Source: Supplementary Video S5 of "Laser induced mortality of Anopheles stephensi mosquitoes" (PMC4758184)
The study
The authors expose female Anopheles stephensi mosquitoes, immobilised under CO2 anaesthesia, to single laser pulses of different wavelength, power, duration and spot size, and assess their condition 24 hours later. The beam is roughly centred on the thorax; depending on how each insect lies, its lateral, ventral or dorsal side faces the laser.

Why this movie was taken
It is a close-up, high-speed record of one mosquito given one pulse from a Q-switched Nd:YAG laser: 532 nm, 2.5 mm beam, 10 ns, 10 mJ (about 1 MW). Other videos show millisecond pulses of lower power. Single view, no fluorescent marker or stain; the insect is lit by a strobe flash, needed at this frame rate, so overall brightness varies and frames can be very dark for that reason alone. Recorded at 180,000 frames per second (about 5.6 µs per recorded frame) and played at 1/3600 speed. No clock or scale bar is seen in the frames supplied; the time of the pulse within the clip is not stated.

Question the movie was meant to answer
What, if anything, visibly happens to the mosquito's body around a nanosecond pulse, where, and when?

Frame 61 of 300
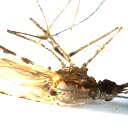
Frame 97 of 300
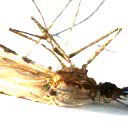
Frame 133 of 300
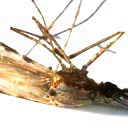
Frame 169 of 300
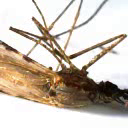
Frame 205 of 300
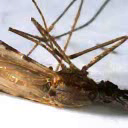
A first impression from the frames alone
The foreleg's forward swing is larger than the push that preceded it. Seen: the leg is first pushed up and away from the head by 3-4 degrees and holds there. It then swings forward and down by about 11 degrees in all, passing well beyond its pre-pulse angle before stopping near frame 241, with the knee bend almost constant. Established: a passive damped spring released at rest from a displaced position cannot overshoot equilibrium by more than its starting displacement. Inference: a simple 'pushed back, then sprang forward' account fails unless the rest angle shifted or energy entered later. Trunk tilt of a degree or two covers only part of the excess. While the leg base accelerates dorsally it should leave the limb lagging upward, so the forward drive might instead come from deceleration of the base, a late push inside the thorax, haemolymph pressure, or direct excitation of muscle.

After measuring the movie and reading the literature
Mosquito foreleg recoils like a passive spring
In the one filmed mosquito hit by a nanosecond laser pulse, a foreleg flicks up about 3.5 degrees, swings about 11 degrees the other way and starts to rebound, and a springy leg kicked once while the thorax under it tilts by about 4 degrees accounts for most of this, leaving 0.1-1.7 degrees of extra shift unexplained.

This concerns one foreleg of one insect. No second nanosecond movie, killed-insect control or second camera exists, so cause and repeatability are untested.

Seen. The pulse falls at frame 31: a spot on the thorax flares, and a frame later the eye has collapsed and material is jetting out. The leg starts to rotate upward by frame 34, about 17 microseconds later. It reaches 3.4 degrees, holds from about frame 60 to 90, then swings about 11 degrees forward and down, to nearly 8 degrees past its start. Whole-leg registration gives 3.9, 10.2 and 6.2 degrees. It does not stop at frame 241 but turns near frame 250 and comes back almost 2 degrees. The observation stands, with that correction.

The reader argued that a spring on a fixed base could not do this unless its rest angle shifted or energy entered later. The fixed spring does fail (3.12 degrees rms). But the rest angle does shift: the thorax tilts forward by 3.98 +/- 0.55 degrees by frame 240, not 'a degree or two'. The tracking recovers imposed tilts to within 0.44 degrees.

One kick plus the mean tilt fits to 0.59 degrees. Left to itself, the leg trace asks for a 4.2 degree shift, about the measured tilt. In body coordinates, overshoot is smaller than lag in 9 of 12 tilt estimates; in the three from the sternum it is equal or up to 13 percent larger. The estimates overlap and come from one movie.

Against a complete account: when the tilt is allowed to be scaled, the fit wants more than was measured in 12 of 12 estimates (1.07-1.72 times), and an added rest shift is forward in 12 of 12 (0.09-1.71 degrees). A late push also improves every fit, but where the misfit is large a rest shift does better (0.21-0.24 against 0.40-0.44 for the sternum). So tilt explains most of the swing; the rest may be underestimated tilt, a changed joint or, less likely, a late push.

Inferred. The leg moves before the trunk has measurably tilted, and the beam footprint in Figure 1 reaches the leg bases, so ablation recoil is a plausible kick. Muscle seems too slow, but was not tested. Out-of-plane rotation cannot be excluded.

The paper notes momentum to the upper thorax and head, not the leg; Figures 1 and 4 and Supplementary Figure S1 show no motion. The nearest opened paper finds Drosophila leg joints to be linear springs. What is left is a modest dynamic example, less than one cycle long.

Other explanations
1. Change of the joint's own rest angle (damage, haemolymph pressure), added to tilt. For: the added shift is forward in 12 of 12 estimates, with rms 0.20-0.26. Against: its size depends on the thorax region chosen (0.09-1.71 deg), so region bias is possible. About 0.4 as an addition, 0.1 as the main cause.
2. Late push (energy entering about 0.55 ms after the pulse). For: adding a push near frame 130 lowers rms in 12 of 12 (to 0.21-0.44), and for the sternum its size (0.21-0.25 deg/frame) exceeds the first kick. Against: for pleura and two other estimates it is small (0.02-0.09) with little gain, and where the residual is large a rest shift fits better (sternum 0.21-0.24 against 0.40-0.44). Only one push form and one starting time were tried. About 0.1.
3. Base translation and its deceleration. Base + tilt with no kick at 32 px: rms 1.24 and about a third of the early lag; a 0.44 fit needs an implausible 5.4 px (geometry gives about 36). Contributor; 0.05 as main cause.
4. Muscle. Not tested directly. Onset at 17 us and reversal within 1.2 ms are fast for muscle; PMC12324252 cites about 40 ms for a fly tibial motor neuron, but direct excitation would be quicker. About 0.03.
5. Projection from out-of-plane rotation. Apparent tibia span varies by about 5 percent (profiles), confounded by saturation and frame edge. Not excluded with one view; about 0.15 that it changes the numbers materially.
6. Saturation or compression artefact. Two methods agree and the motion is smooth through well exposed frames 150-300; 12-frame compression steps exist. Under 0.03.

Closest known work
Nearest opened: PMC12324252 (passages). Passive torque at Drosophila leg joints is a linear spring over more than 40 degrees each side of rest and much larger than the leg's gravity torque. Same: a fly leg as a spring about a body-fixed rest angle. Differs: static; no impulse or ringing in passages read. Left as new: a dynamic case in one mosquito on the sub-millisecond scale.
PMC3739007 (passages): passive joint forces drive insect limbs without motor activity; larger, slower, inertia said to be small. Here inertia is visible.
PMC12079660 (passages): perturbed cricket antennae measured relative to their moving base, near critical damping, 71 percent without oscillation, about 11 Hz when they do. Same method idea; differs in appendage, damping and frequency.
PMC4758184 (source; passages): same movie, momentum to thorax and head only.
PMC7481216 (passages): in-flight dosing filmed at 2000 frames/s; the search found no leg or momentum passage.

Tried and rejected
Wide femur fit (jumps in washed-out frames). Front-scutum region (correlation 0.70-0.82, inconsistent). Background-shadow control (failed, saturation). Other-leg line fits (residuals to 0.6 px, jumps), so no second leg replicates the finding. Motion threshold in S3/S4 (compression steps). Shift fit to frame 160 (unconstrained). Fixed-rest spring and base-only models (poor fit). Late-push model (helps in 12 of 12, but less than a rest shift where it matters). A claim that tilt fully explains the swing: narrowed after the scale test.

